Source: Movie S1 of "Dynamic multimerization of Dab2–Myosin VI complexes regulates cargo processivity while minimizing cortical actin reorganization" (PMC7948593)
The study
The authors use purified proteins, with no cells in this assay, to ask how the myosin-interacting region (MIR) of human Dab2 affects the binding, dimerization and motility of full-length human myosin VI on actin.

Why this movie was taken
It is one of three linked movies of the same spot in a two-colour TIRF motility assay: the Dab2 MIR-GFP channel, the Cy3-myosin VI channel and their merge. This file appears to be the GFP channel alone (green), a single small crop of 14 by 26 pixels. Green reports GFP-tagged Dab2 MIR. Biotinylated actin filaments are fixed to the passivated glass through neutravidin and are not shown in this channel. The Dab2 MIR-GFP and Cy3-myosin VI mix was added at 50 pM with 2 mM ATP. The methods state imaging at 10 frames per second; the movie's playback timing, pixel size and scale bar are not given.

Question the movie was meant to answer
What does the Dab2 MIR-GFP signal do over time in the presence of myosin VI and actin, and does its position change?

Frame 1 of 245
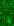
Purified human myosin VI, the Dab2 MIR and surface-fixed actin make up this system, with 2 mM ATP as fuel. Myosin VI is the motor that walks toward the pointed (minus) end of actin, opposite to most myosins. In other work, the full-length protein without cargo is largely a folded, autoinhibited monomer, which cannot walk processively because a single head lets go of actin in each ATP cycle. Dab2, an endocytic adaptor, binds the motor's C-terminal cargo-binding tail, and this binding is thought to unfold the motor and help bring two together, so that one head can hold the filament while the other steps.

The MIR has no motor of its own, so sustained directional movement of its GFP would suggest that myosin VI is carrying it. At 50 pM, complexes should be sparse enough to follow singly, and TIRF favours those held near the glass over those diffusing freely.

At the start, a weak local concentration of MIR-GFP stands out in the lower part of the field, only modestly above a noisy background. It is probably one or a few MIR molecules held at the surface, plausibly through myosin VI on actin, but nonspecific sticking is possible. One frame cannot show movement, and neither motor nor filament is visible here.

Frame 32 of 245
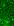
The MIR-GFP complex stays held near the surface, because its signal keeps returning in the same lower region and is lost in none of these frames. A freely diffusing molecule would leave such a small area almost at once, so a tether is likely. In the companion Cy3 movie of the same spot, myosin VI signal sits here too, so myosin VI bound to actin is a better reading than MIR stuck to the glass alone.

The complex also shifts slowly toward the bottom of the field, by a little over half a spot width, and the myosin VI signal shifts the same way. That is about 0.2 µm if the camera samples 100 nm per element, well above the localization scatter. It could be a few myosin VI steps of roughly 30 nm each, slack in the tether, or one complex replacing another beside it; the shift is too short to establish walking.

Around frame 17 the signal is brighter, and a second patch appears just above it, then is gone by frame 22. This could be a brief visit by another MIR-GFP, or fluctuation in a weak signal; it does not demonstrate dimerization.

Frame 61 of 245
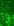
MIR-GFP remains associated with the same stretch of surface, with no measurable net travel, so the slow shift toward the bottom of the field has stopped. The lower patch recurs in most frames, dimming briefly around frames 40–44 and 49–52. At frame 47 a second, brighter patch sits just above it; it is gone by frame 56, while a dim lower patch remains, and a similar pair returns, brighter, at frame 61.

Because the upper patch reappears near its earlier position, a second MIR-GFP may be held there intermittently, perhaps on the same unseen filament. In the companion Cy3 movie the myosin VI signal is stretched along the same line during this interval, which favours a second motor-bound complex, or one complex flicking between two positions, over noise alone. Blinking, binding and release, or a flexible tether could all make the GFP come and go.

In other work, a single myosin VI head in millimolar ATP lets go of actin within a fraction of a second. If playback is 10 frames per second, this complex has been held for about six seconds, better explained by a stalled multi-headed complex or an extra attachment to the surface, though repeated rebinding is possible. Two nearby patches do not show a dimer.

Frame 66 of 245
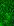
The MIR-GFP complex stays bound while its signal fluctuates strongly, and the balance of that signal tips toward the top of the field. It stays fairly even through frames 62 to 64 and then brightens at frame 65, when the upper patch outshines the lower one. The drop at frame 66, nearly to background, could be GFP blinking, release, or the tethered GFP moving away from the glass; one dim frame cannot separate them.

At frame 65 the two patches are nearly continuous, so they could be one broken-up spot. However, myosin VI in the companion Cy3 movie also has an upper lobe in these frames, so a second complex just ahead of the first remains plausible.

The shift may be the first sign of stepping: the myosin VI signal edges the same way, although half a second is too short for the GFP alone to show travel. Myosin VI is still there at frame 66, which makes blinking or loss of the MIR more likely than detachment of the whole complex.

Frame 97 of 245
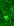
The MIR-GFP complex is now moving, slowly and in one direction, as expected if myosin VI is walking along actin. Between frames 66 and 97 its centre advances toward the top of the field by nearly one spot width, and the myosin VI signal in the companion Cy3 movie advances by the same amount. If the camera samples 100 nm per element and playback is 10 frames per second, this is about 0.3 µm at roughly 95 nm per second. In other work, single myosin VI molecules in living cells average about 90 nm per second [PMC13003488], so the pace is a reasonable one.

The advance is easy to miss in any pair of frames, because each step is far smaller than the spot. MIR-GFP is present through most of the interval and sinks into the background only in single frames, at 71, 83 and 86. Gaps that short, with the motor still in place, fit GFP blinking better than release and a new landing at 50 pM.

The signal becomes compact and brighter from about frame 88. A second MIR-GFP or a GFP held closer to the glass could do this; brightness here cannot count molecules. The bright signal in the lower left corner at frame 76 is a separate, brief visitor.

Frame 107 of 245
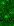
The MIR-GFP complex keeps creeping toward the top of the field, consistent with myosin VI still stepping. Over one second its centre advances by about a quarter of a spot width, roughly 0.1 µm under the same assumptions. That is only about three myosin VI steps, and close to what single frames can resolve, but the myosin VI signal in the companion Cy3 movie shifts by a similar amount in the same direction.

The signal is present in every frame of the interval. Its brightness and outline fluctuate: it is compact at frames 97, 100 and 104, looser at 99 and 102, and dimmer but still distinct at 107. The dimming is within the earlier flicker, so it shows neither release nor bleaching.

Unbroken presence during slow travel points to a complex that holds actin continuously, with at least one head bound at all times, rather than a series of separate landings. It does not say how many heads or MIR molecules are in the complex.

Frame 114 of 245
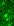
The MIR-GFP complex stays on its track and continues its slow advance; since frame 97 it has gained about 0.13 µm under the same assumptions, with the myosin VI signal of the companion Cy3 movie keeping pace. Its signal is strong at 109, spreads at 112, nearly vanishes at 113 and is back at 114 in line with the earlier path. Myosin VI does not drop out at 113, so GFP blinking, or a tethered GFP briefly moving away from the glass, fits better than release and replacement by a new molecule at 50 pM.

Signal near the bottom edge at frame 112 sharpens into a bright spot at 113, but this is not the complex moving. It lies more than two spot widths away, too far for stepping between neighbouring frames at myosin VI speeds. It could be another MIR-GFP visiting briefly, or noise.

At 114, a compact second patch lies about one spot width behind the main one. This clear separation suggests a second MIR-GFP near the track, but a single frame establishes neither its binding nor dimerization.

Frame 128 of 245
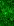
The MIR-GFP complex speeds up, as if myosin VI has met a clear stretch of actin. Its signal advances toward the top of the field by about one spot width from frame 114 to 128, roughly twice its earlier pace, and the myosin VI signal in the companion Cy3 movie does the same. Whole-field drift is not the cause, because a weak patch near the top, visible in many of these frames, does not share the advance.

Under the same assumptions this is about 0.3 µm at 200 nm per second, within the range expected for walking myosin VI. A faster stretch could mean shorter waits between steps, fewer obstacles, or release of an extra attachment; nothing in this channel separates these.

The MIR-GFP signal is dim here, and broken up at frames 123 and 126, so its position in any single frame is uncertain. The continuous motor signal makes replacement by a newly landed molecule unlikely.

The lower patch persists at 116 and is lost by 121, which makes a briefly held second MIR-GFP more plausible. Its loss could be bleaching, blinking or release.

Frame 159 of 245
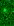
The MIR-GFP complex continues its one-way run, consistent with myosin VI carrying it along actin. Between frames 128 and 159 it gains about one spot width, roughly 100 nm per second under the same assumptions, so the fast stretch has ended.

Its signal falls almost to background from about 132 to 142, then recovers on the same path at 143 and is brighter from 149. In the companion Cy3 movie, myosin VI stays bright and keeps advancing throughout this second, so the motor did not let go. Either the GFP blinked, or one or more MIR molecules left and others rejoined. Single-molecule work puts the lifetime of the Dab2–myosin VI bond on the order of the motor's one-second ATPase cycle [PMC8113857], so exchange of the adaptor on a walking motor is possible, although rebinding from 50 pM in so short a time would be unlikely.

A long one-way run suggests a motor with at least two heads working together, as a dimer would have, though this channel cannot count them. A patch to its right recurs without a matching advance, arguing against drift. Little advance shows from 154 to 159, but over so few frames a pause cannot be told from scatter.

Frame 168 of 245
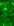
The MIR-GFP complex makes a further small advance in the same direction, consistent with myosin VI still carrying it along actin. Its centre changes little from frame 159 through 162, then shifts toward the top of the field through 163, 165 and 168, by a third of a spot width or so in all. With the same assumptions, the average is about 150 nm per second. The early hesitation could be a wait between steps, but it is near the localization scatter, and myosin VI in the companion Cy3 movie moves on at an average pace, so no pause is established.

Drift is not a good explanation: a patch cut by the right edge, visible in several of these frames, does not share the advance.

At 161–162 a second lobe appears about one spot width behind the main spot and is largely gone by 165. It could be a transient second MIR-GFP or noise; the complex itself brightens over the same frames, but neither change shows dimerization.

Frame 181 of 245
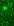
The MIR-GFP complex slows but does not clearly stop, so myosin VI, if it is the carrier, is taking longer between steps. The signal appears in every frame of the interval, and its centre gains about 0.07 µm under the same assumptions, roughly 50 nm per second or half the earlier pace. Myosin VI in the companion Cy3 movie slows to a similar rate. The complex does not slip back, which supports the advance up to 168 as real displacement.

With 2 mM ATP, fuel shortage is an unlikely cause. A surface attachment partly blocking the track or strain on the motor could lengthen its waits, but actin is not visible here.

The spot becomes broader and brighter at 179 and 181, perhaps because the GFP lies closer to the glass or another MIR-GFP has joined; this does not establish dimerization. A separate patch at the left edge, present at 175–177 and gone by 179, could be a brief visitor or noise.

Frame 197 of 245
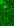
The MIR-GFP complex picks up speed again in the same direction, as expected if myosin VI had only been slowed on actin. Its signal is distinct throughout. Its centre holds until about frame 185, then moves toward the top of the field by 189, holds near there through 194 and edges further by 197, about half a spot width in all, with little sideways change. With the same assumptions, that averages about 100 nm per second. The recovery argues against the filament's pointed end as the cause of the slow stretch. No steady landmark is visible here to exclude drift.

The broader, brighter signal of 179–184 shrinks back by 189, so any second MIR-GFP there was brief, and flicker remains enough to explain it.

At 197 a stronger signal stands out in the top left corner, after a faint hint at 194. This is probably another MIR-GFP complex or cluster reaching the surface, but the crop cuts it off, so its arrival route is unknown.

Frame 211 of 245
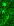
The MIR-GFP complex keeps advancing in the same direction, consistent with myosin VI still carrying it along actin. Its signal is distinct in every frame sampled and moves toward the top of the field from 197 to 202, holds there through 206 within the scatter, then advances again by 211. That is about two camera pixels in all, or roughly 150 nm per second with the same pixel and playback assumptions. A weak patch behind it, probably another MIR-GFP held at the surface, recurs from 202 to 211 without a matching advance, which argues against drift in this interval.

The separate signal in the top left corner spreads toward the moving complex by 204 and is gone by 206, as the complex becomes broader and brighter. The second cluster may have joined it, but release, bleaching or exit from the crop fits too, and the complex brightened similarly before without a visible partner. Neither the brightening nor the proximity demonstrates dimerization.

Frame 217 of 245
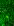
The MIR-GFP complex that had been advancing disappears from its track, so its run has probably ended, though it could still return. It gains less than one camera pixel toward the top of the field from 211 to 213, weakens through 214–216 and cannot be distinguished from background at 217. Myosin VI may have let go of actin, perhaps at the filament's pointed end, or the GFP may have bleached or blinked. A single GFP should bleach in one step, so the fading over several frames could mean more than one GFP or a complex leaving the TIRF field, but noise could also blur a single step.

Another MIR-GFP is probably held in the lower part of the field: a compact signal recurs there from 213 to 217, after a weak hint at 211, with no net travel. It lies about 13 pixels from the first and overlaps with it in time, so it is not the runner slipping back. Signal at the bottom edge, strongest at 214–215, may be a third, cut off by the crop.

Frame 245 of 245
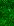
The MIR-GFP complex that had been advancing does not reappear where its run ended, in any frame through 245. Myosin VI detachment or loss of the GFP signal by bleaching therefore looks more likely than a short blink. Myosin VI signal in the companion Cy3 movie persists briefly beyond that point, but it merges with another signal at the crop's edge, so it cannot settle which happened.

A compact, bright MIR-GFP signal appears at about frame 221, well behind the end of the run, and is gone by 227. Myosin VI signal comes and goes at the same place over nearly the same frames, so this is probably a new motor–MIR complex landing on or near the same track and leaving within about half a second. It may edge toward the top of the field, but its stay is too short to call it a run. It lies too far from the lower spot of 217 for that one to have walked there.

The lower spot is mostly missing from 222 to 231, and a patch recurs close by at 236 and 239–241, without a matching myosin VI signal, so this could be MIR stuck to the surface or a motor without a working dye. The broad haze at 236 is not a bound complex.

Overall, MIR-GFP lingered, then moved one way over about five spot widths, which supports transport by myosin VI but does not show dimerization.

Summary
In this reconstituted system, myosin VI uses ATP to step toward actin's pointed end, and the Dab2 MIR, which has no motor of its own, can move directionally only if carried. Times assume 10 frames per second. From frame 1 to about 50–60 (0–6 s), MIR-GFP was held in the lower field, shifting slightly toward the bottom of the field in the first 3 s and then lingering. It then advanced the opposite way, toward the top of the field, in one long run until it faded at 214–217 (about 21.5 s). From frame 61 to 213 it travelled about five spot widths in 15 s: roughly 1.7 µm at 110 nm per second if the camera samples 100 nm per element, or 1.6 times those values at 160 nm. The pace varied, fastest at 114–128 (about twice the average) and slowest at 168–181 (about half). MIR-GFP was nearly lost for a second at 132–142 and returned on the same path. Only brief or intermittent MIR-GFP signals followed the run, including a short visit at 221–226.

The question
Yes, the MIR-GFP signal changes position: after lingering near one place it moves steadily in one direction and disappears. The advance is already clear between 66 and 97, and 97, 128, 159, 197 and 211 show its length. Patches that did not share the advance at 104–126, 154–170 and 202–214 argue against drift. The companion Cy3 movie of the same spot shows myosin VI following the same path at the same average speed, including the second when the GFP was dim, so myosin VI is very probably the carrier. Actin is not visible, so which way the filament points is inferred. The movie shows neither dimerization nor what myosin VI would do without the MIR; in this laboratory's later work with the same kind of assay, full-length myosin VI alone was nonprocessive, and the GIPC MIR did not change that [PMC8908270].

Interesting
First, MIR-GFP faded for about a second at 132–142 while myosin VI kept walking. The GFP may have blinked, or MIR may have exchanged on a moving motor; the Dab2–myosin VI bond is reported to turn over on about the timescale of the one-second ATPase cycle [PMC8113857]. Confidence in the gap is high, in exchange low. MIR labelled in two colours, or a dye that does not blink, would test it.

Second, the complex lingered for about six seconds before the run, with myosin VI already present and its signal stretched along the same line as the MIR-GFP patches. It may have been stalled, or waiting for a second motor to join or for a surface attachment to release. Confidence is low. Photobleaching step counts at departure, in both colours, would help.

Third, the pace changed within one run without slipping back. Slow stretches could be obstacles such as neutravidin attachments, or longer waits between steps. I am moderately sure of the slow stretch at 168–181, which both colours show, but not of full pauses. Faster, finer tracking with varied ATP and attachment density would test this: ATP-limited waits should lengthen at low ATP, and obstacles should recur at fixed places.

